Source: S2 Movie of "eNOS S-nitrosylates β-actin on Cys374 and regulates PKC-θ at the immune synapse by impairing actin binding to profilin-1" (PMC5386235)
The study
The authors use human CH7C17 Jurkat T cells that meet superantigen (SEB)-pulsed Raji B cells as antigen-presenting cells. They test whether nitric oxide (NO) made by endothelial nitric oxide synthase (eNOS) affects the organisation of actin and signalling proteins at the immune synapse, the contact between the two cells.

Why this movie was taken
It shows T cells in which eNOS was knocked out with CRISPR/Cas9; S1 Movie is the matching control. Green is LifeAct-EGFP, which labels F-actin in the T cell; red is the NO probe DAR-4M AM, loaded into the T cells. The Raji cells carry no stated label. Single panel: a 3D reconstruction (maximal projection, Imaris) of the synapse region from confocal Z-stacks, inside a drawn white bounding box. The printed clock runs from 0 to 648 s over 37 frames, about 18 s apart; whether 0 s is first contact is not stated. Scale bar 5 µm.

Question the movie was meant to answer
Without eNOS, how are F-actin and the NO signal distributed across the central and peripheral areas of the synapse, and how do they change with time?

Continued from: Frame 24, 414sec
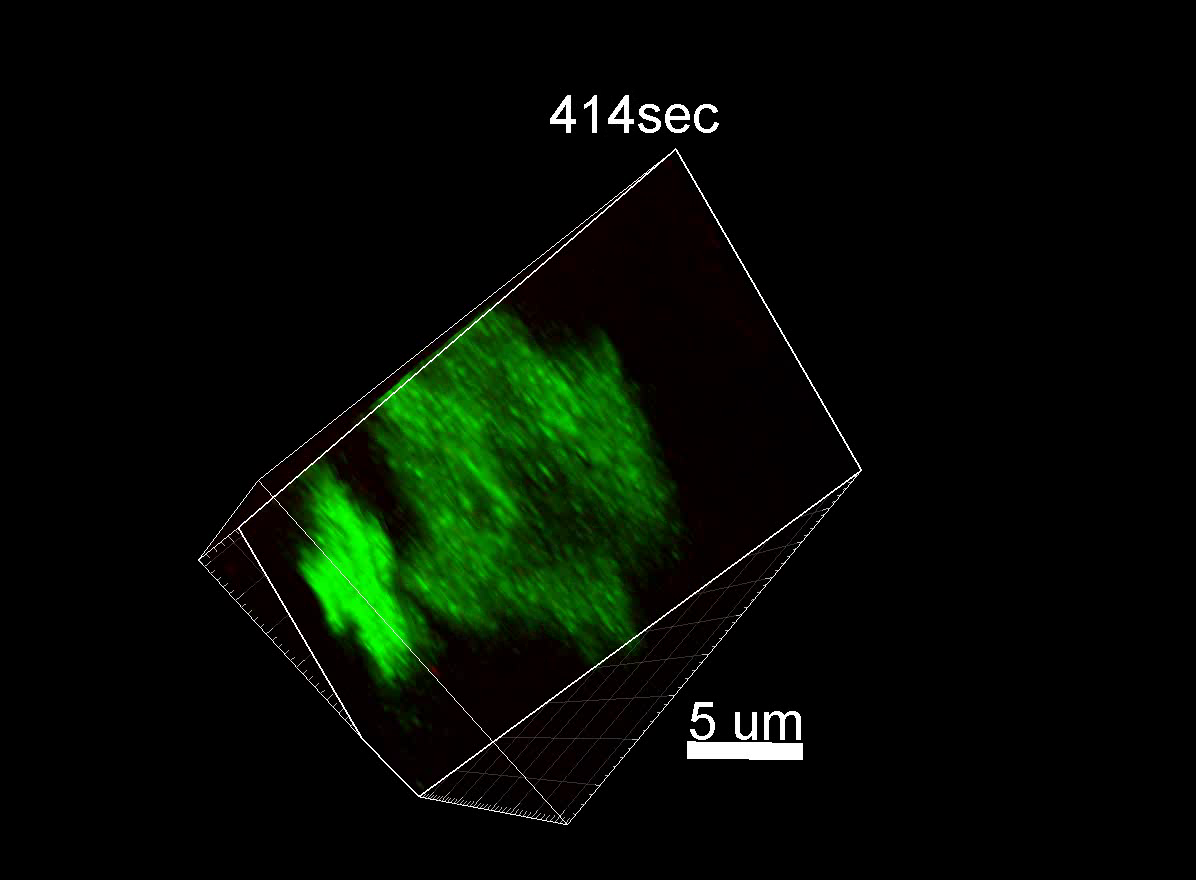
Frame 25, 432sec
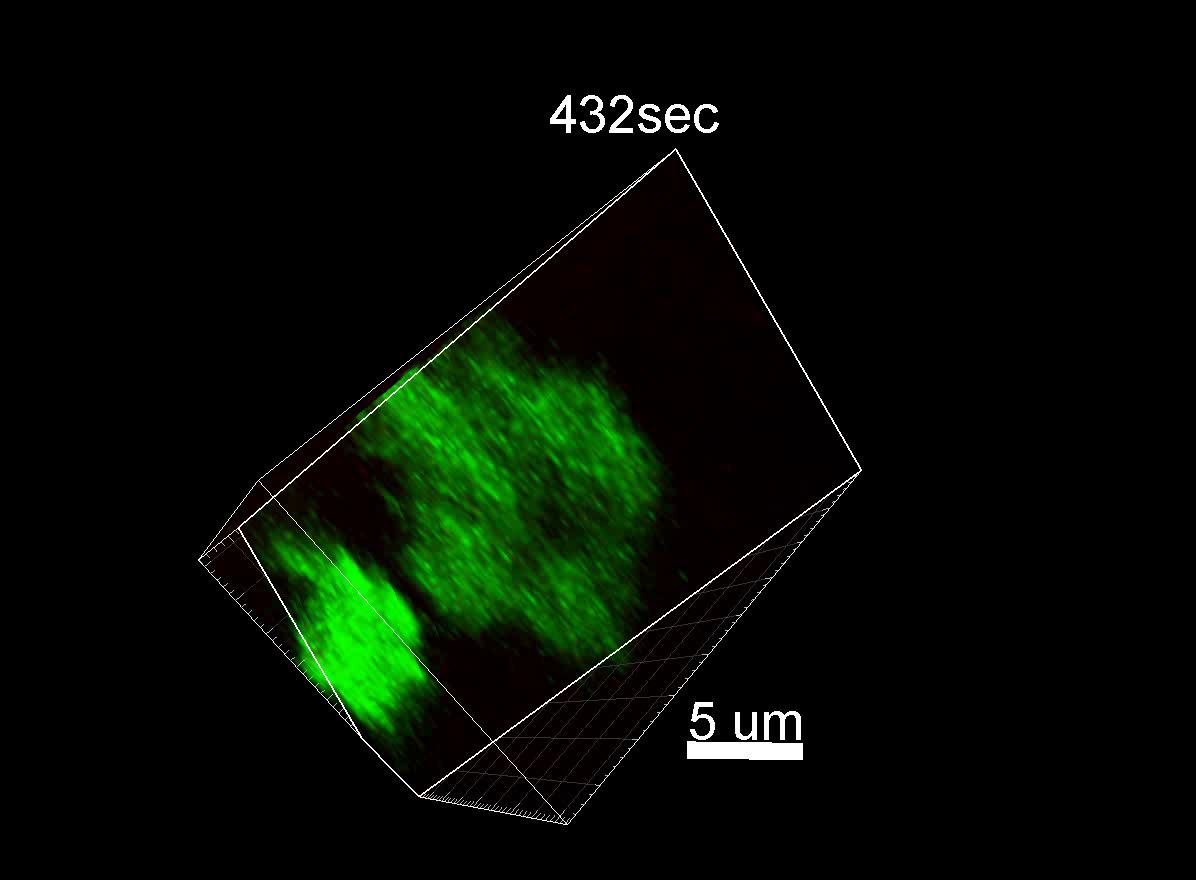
The neighbouring F-actin-rich structure behaves like a separate, motile cell. Its bulk shifts about 2 µm along the synapse flank in 18 s and changes from a long strip into a broader, compact mass with a thin projection. A thin dark gap, under 1 µm where the two lie closest, still separates it from the synapse rim. That speed fits a crawling or reshaping lymphocyte better than local growth of this T cell's edge, although the cropped volume hides the rest of its body.

The T cell itself smooths its far flank into an arc by drawing that edge in by 1-2 µm, removing the corner and the notch there, while the flank facing the neighbour keeps its recess between two lobes. Local protrusion and retraction therefore probably still run side by side. The F-actin-poor area persists as a smaller, compact, off-centre gap about 3-4 µm wide, so clearing continues without eNOS. The DAR-4M speck near the neighbour disappears, and no NO enrichment develops in rim or centre.

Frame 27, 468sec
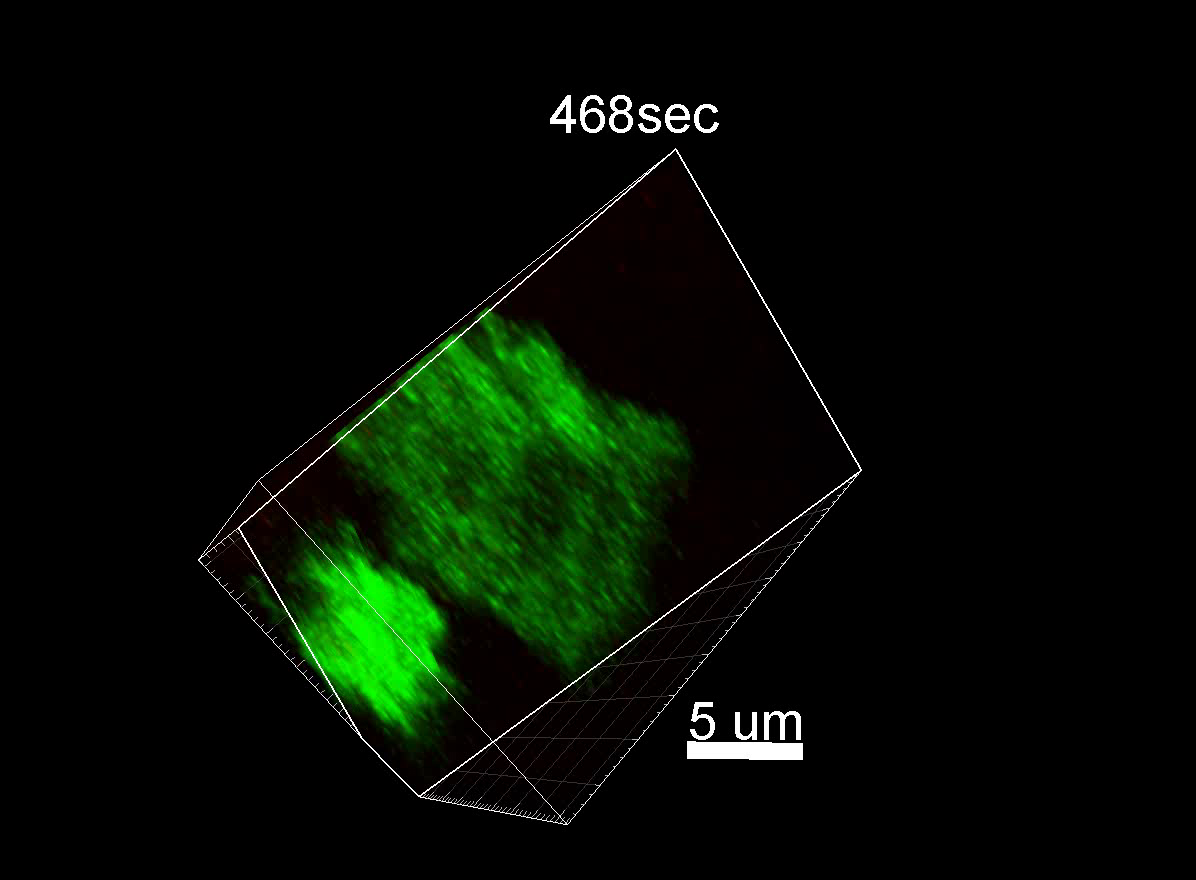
The T cell fills in the flank facing its neighbour while keeping a weaker central clearing, so the indentation seen at 432 s was temporary. By 468 s the recess and notch on that flank have become a nearly straight, F-actin-filled edge, probably through local Arp2/3 assembly plus slight withdrawal of the lobe between them. On the far flank, the smooth arc breaks up: a corner pushes out about 1 µm, and at 450 s a thin F-actin-poor strip runs from the gap toward a notch beneath it. By 468 s that strip has partly refilled, the corner is pointed, and the gap is soft-edged and shallow, with a dense band along one side. Assembly or redistribution probably brings F-actin back faster than it is cleared, though clearing has not failed.

The neighbouring cell extends a blunt, F-actin-rich bulge toward the rim at 450 s, then broadens around it, supporting a separate, motile cell. DAR-4M shows no NO enrichment in rim or centre.

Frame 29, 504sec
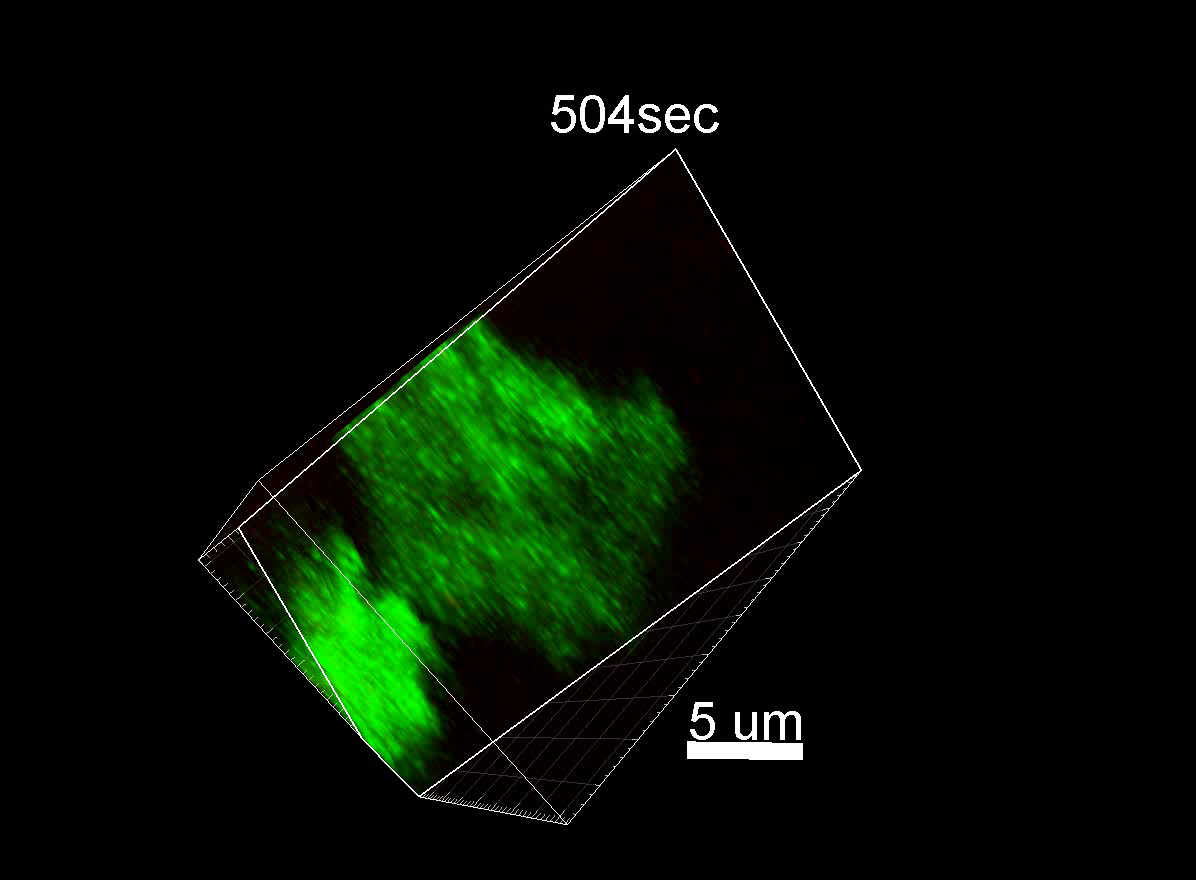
The T cell loses its distinct central clearing as F-actin fills the contact, so the weakening seen at 468 s has gone further. By 486 s only a faint patchy depletion remains, and by 504 s a denser F-actin band crosses the former gap, leaving weak thinning mainly toward the side away from the neighbour. The clearing lasted over five minutes without eNOS but is not permanent. Renewed assembly, slower disassembly or inward delivery of rim actin could each refill it; a change in cortical depth within the projection could contribute.

The edge keeps reshaping. On the far flank, the corner blunts by 486 s, then a rounded lobe stands out beside a new notch by 504 s. The flank facing the neighbour is nearly straight at 486 s, with a dark gap about 1 µm wide between the cells; by 504 s its middle bulges out by about 2 µm and closes that gap. The neighbouring cell elongates along this flank and splits its front into two projections, one meeting the rim. The T cell thus moves toward its neighbour here instead of being dented by it, though overlap in the projection could imitate contact. DAR-4M specks remain sparse, with no NO enrichment.

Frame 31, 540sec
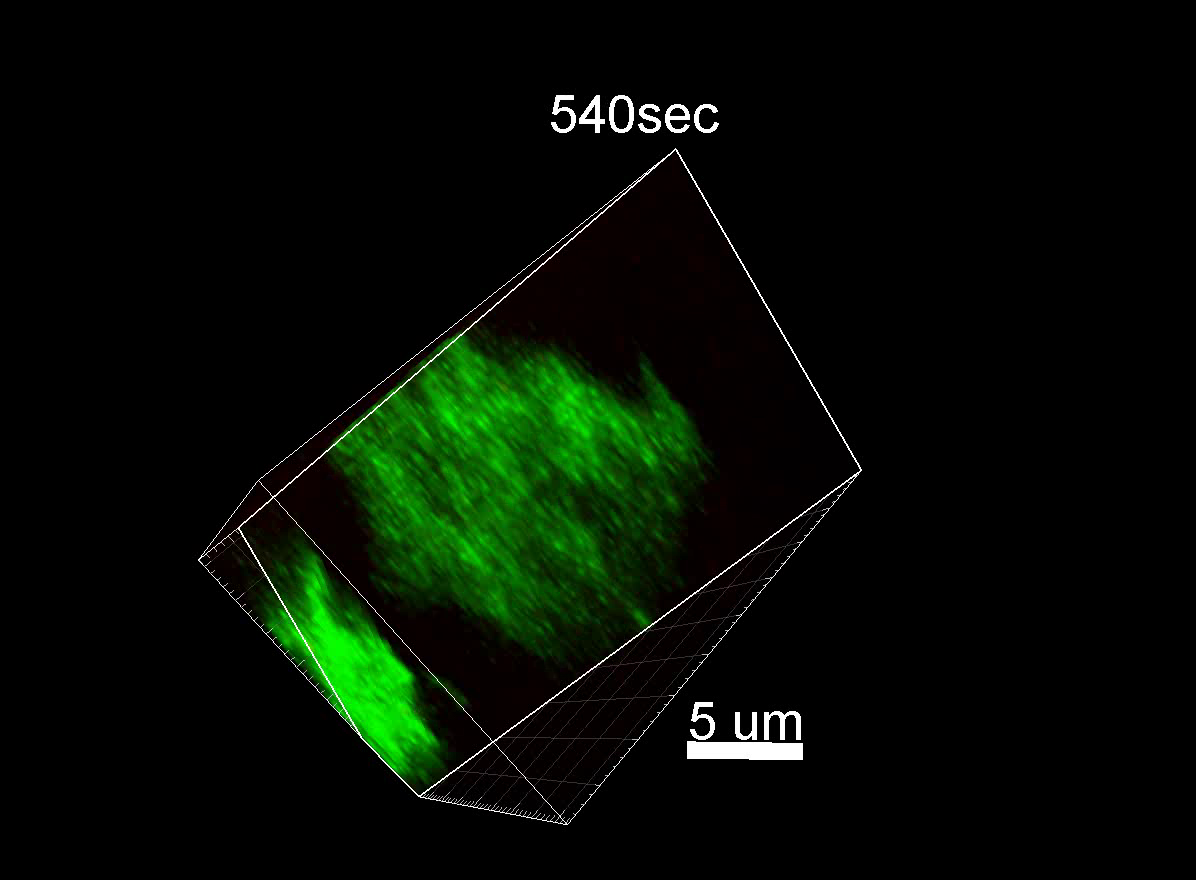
The T cell keeps F-actin across its contact rather than rebuilding a clear ring, so the refilling seen at 504 s is not just a momentary flicker. At 522 s a dim patch lies off-centre, and by 540 s F-actin is mottled, with denser zones near two flanks and shallow thinning between them. Assembly and removal may be near balance here, although changing cortical depth could soften a real gap in the projection.

The neighbouring cell draws back its two projections, mostly by 522 s, and narrows into a strip about 2-4 µm from the rim. Its clean separation, with no visible F-actin bridge, strengthens the view that it is a distinct cell. The T cell's touching corner also withdraws, by about 1 µm in each interval, so the two cells part from both sides and the facing flank flattens as its recess partly fills. On the far flank the notch persists beside a pointed lobe that advances almost 1 µm. DAR-4M shows no NO enrichment in rim or centre.

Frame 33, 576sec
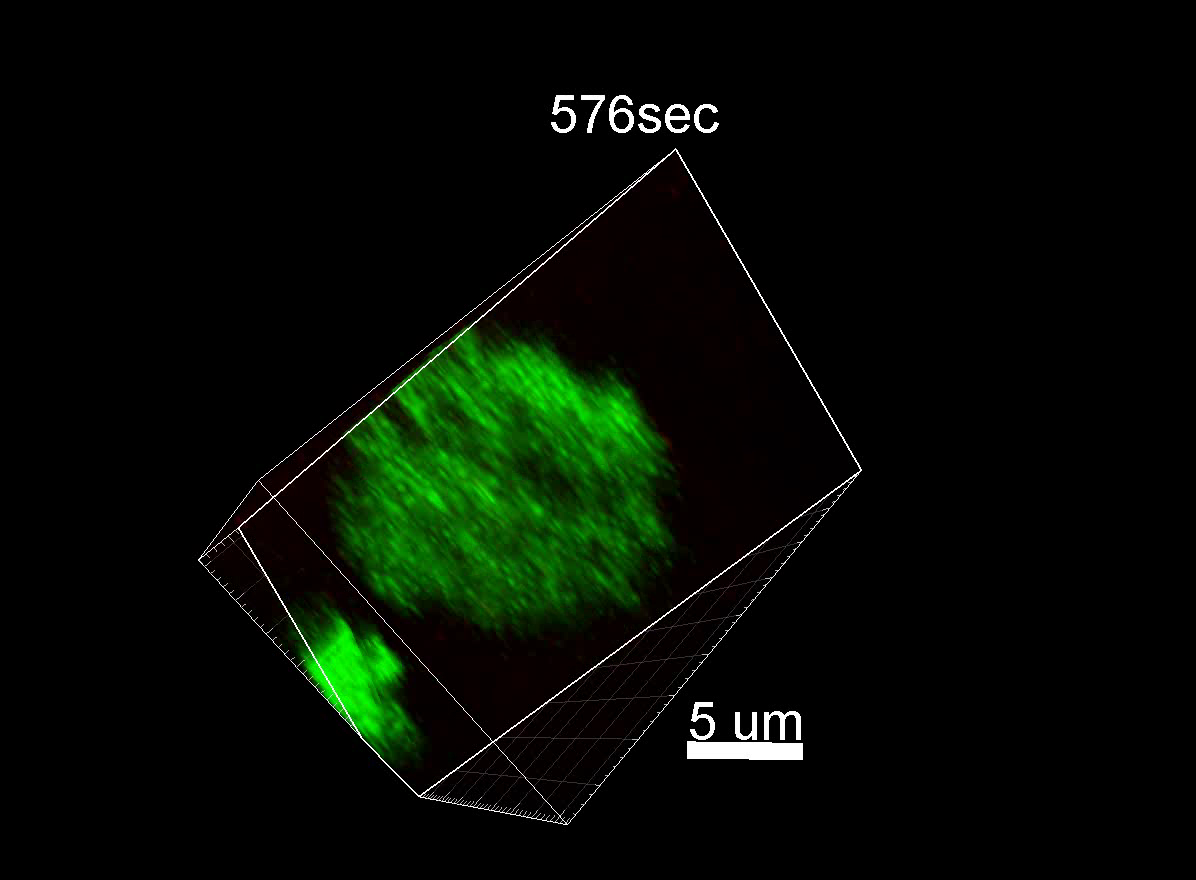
The T cell rounds its contact again and shifts it slightly toward the flank the neighbouring cell had crowded. On the far flank, the pointed lobe withdraws by about 1.5 µm, mostly by 558 s, and the notch beside it is gone by 576 s. The facing flank meanwhile bulges out by 1-2 µm into a smooth arc. Local Arp2/3 assembly on one side and contraction or disassembly on the other could produce this, though some sliding of the whole cell is possible.

F-actin becomes more polarised than ring-like: a dense arc builds along the far flank, with a small, shallow, off-centre depletion beneath it at 576 s. This may be a renewed bout of clearing, but much of the contact stays F-actin-filled. The neighbouring cell shortens and forms a small side lobe, probably as it leaves the volume; its retreat may give the T cell room. DAR-4M shows only faint, scattered specks, without NO enrichment in rim or centre.

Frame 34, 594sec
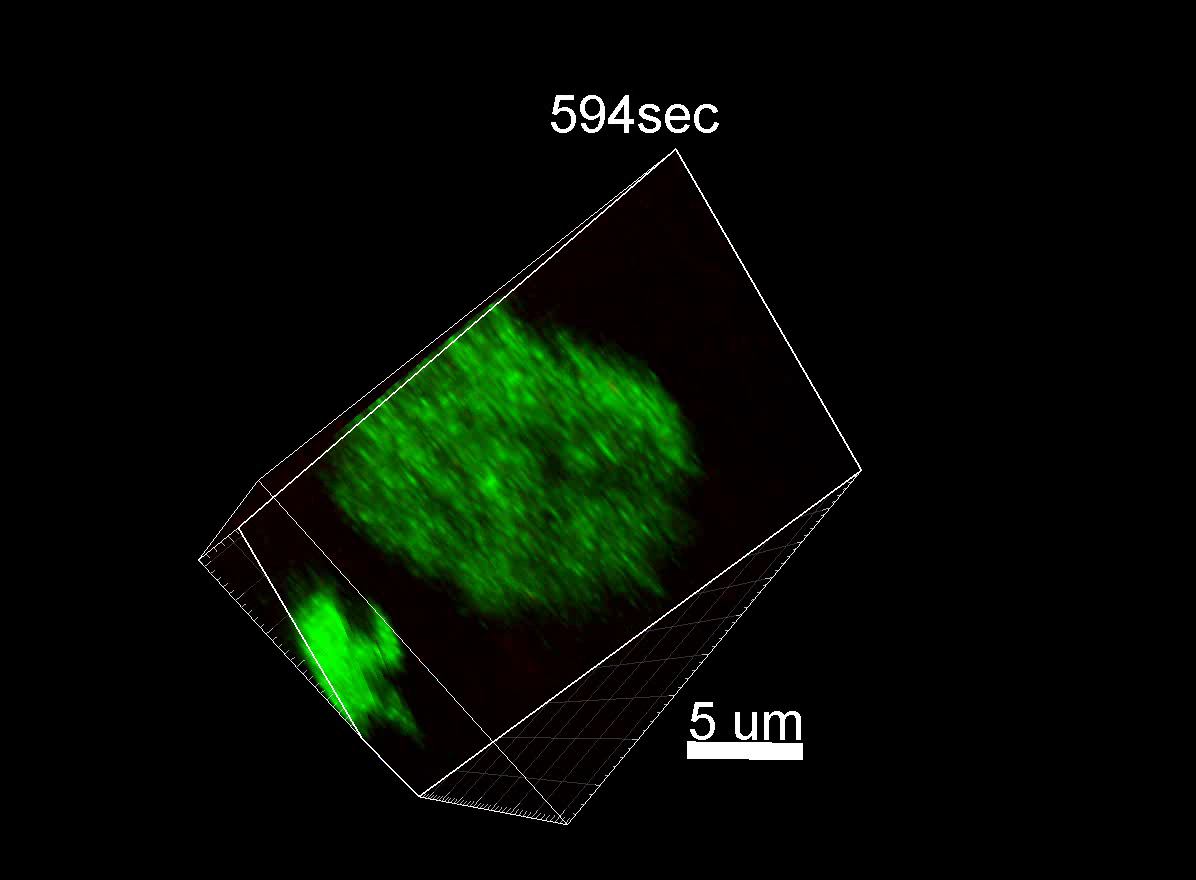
The T cell spreads F-actin more evenly through its contact instead of extending the clearing that seemed to be restarting. The dense far-flank arc becomes less distinct, F-actin fills the ragged gaps along the cropped edge, and only a small, patchy, off-centre depletion remains. Local assembly or redistribution is probably offsetting removal, although cortical depth could still mask a shallow gap.

The contact also shifts: the far flank advances by about 1 µm, while the corner facing the neighbour withdraws by 1-2 µm, reversing part of the bulge seen at 576 s. Local protrusion and retraction could cause this, but the neighbouring cell moves by about 1 µm in a partly similar direction, so shared drift may contribute.

The neighbour has not continued to leave, as I suggested; its side lobe lengthens and clefts separate its projections, consistent with active remodelling. DAR-4M shows isolated specks at the T cell's edge, without sustained NO enrichment in rim or centre.

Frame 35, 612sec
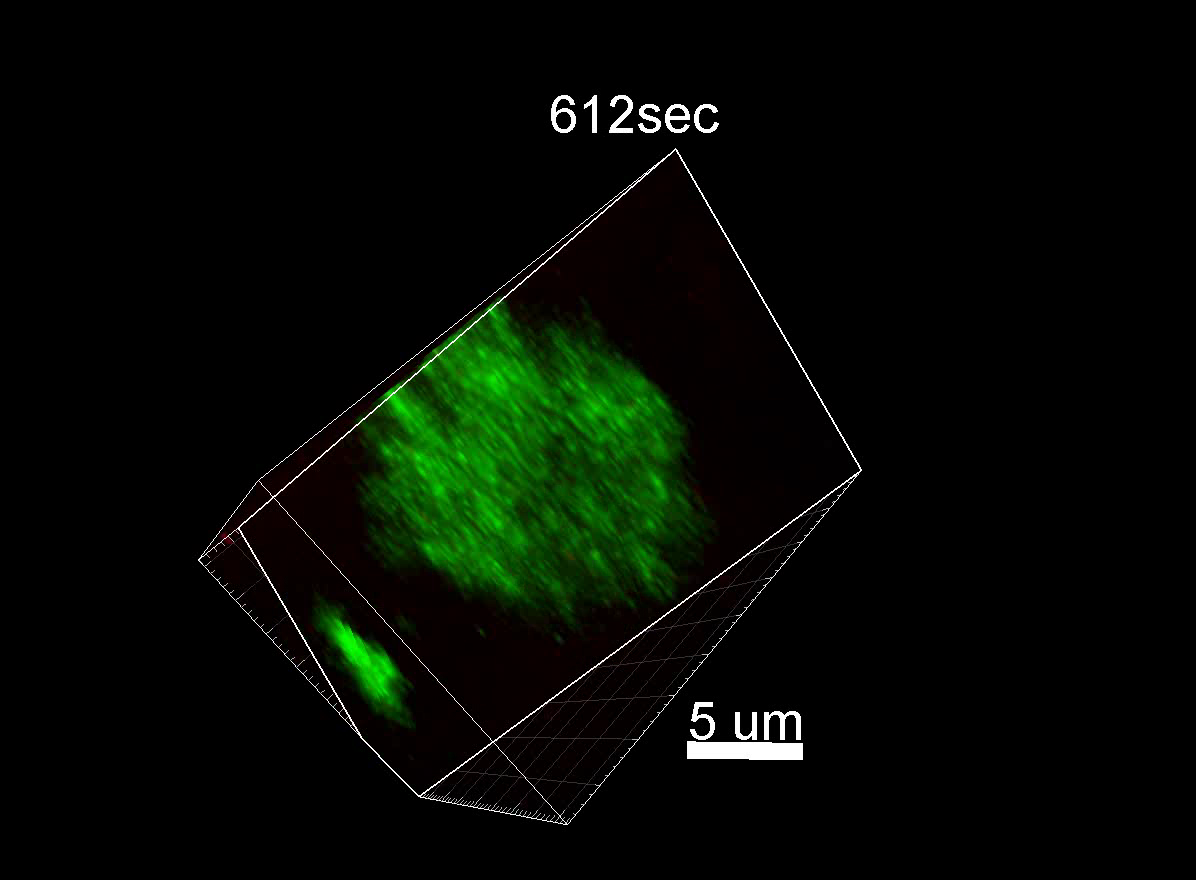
The T cell draws in its flank near the neighbour and the cropped edge by about 1.5-2 µm, while the opposite side advances by about 1 µm and its ragged recess fills. Local contraction or disassembly on one side and Arp2/3-driven assembly on the other could explain this, though slight sliding or shared drift is possible. A new notch also opens on the far flank near the cropped edge, so the edge is not simply translating.

F-actin continues to fill the contact: what remains of the off-centre depletion becomes shallower, with interior F-actin a little denser on average than the rim. A dense band lies inside a dim fringe on the retracting flank, perhaps rim actin left behind or moving inward. Ring formation has not resumed.

The neighbouring cell loses its side lobe and projections and narrows to a strip about 5-6 µm long, suggesting withdrawal or a shift in depth. Tiny F-actin spots between the cells may be process tips or fragments. One DAR-4M speck lies away from the synapse, without NO enrichment in rim or centre.

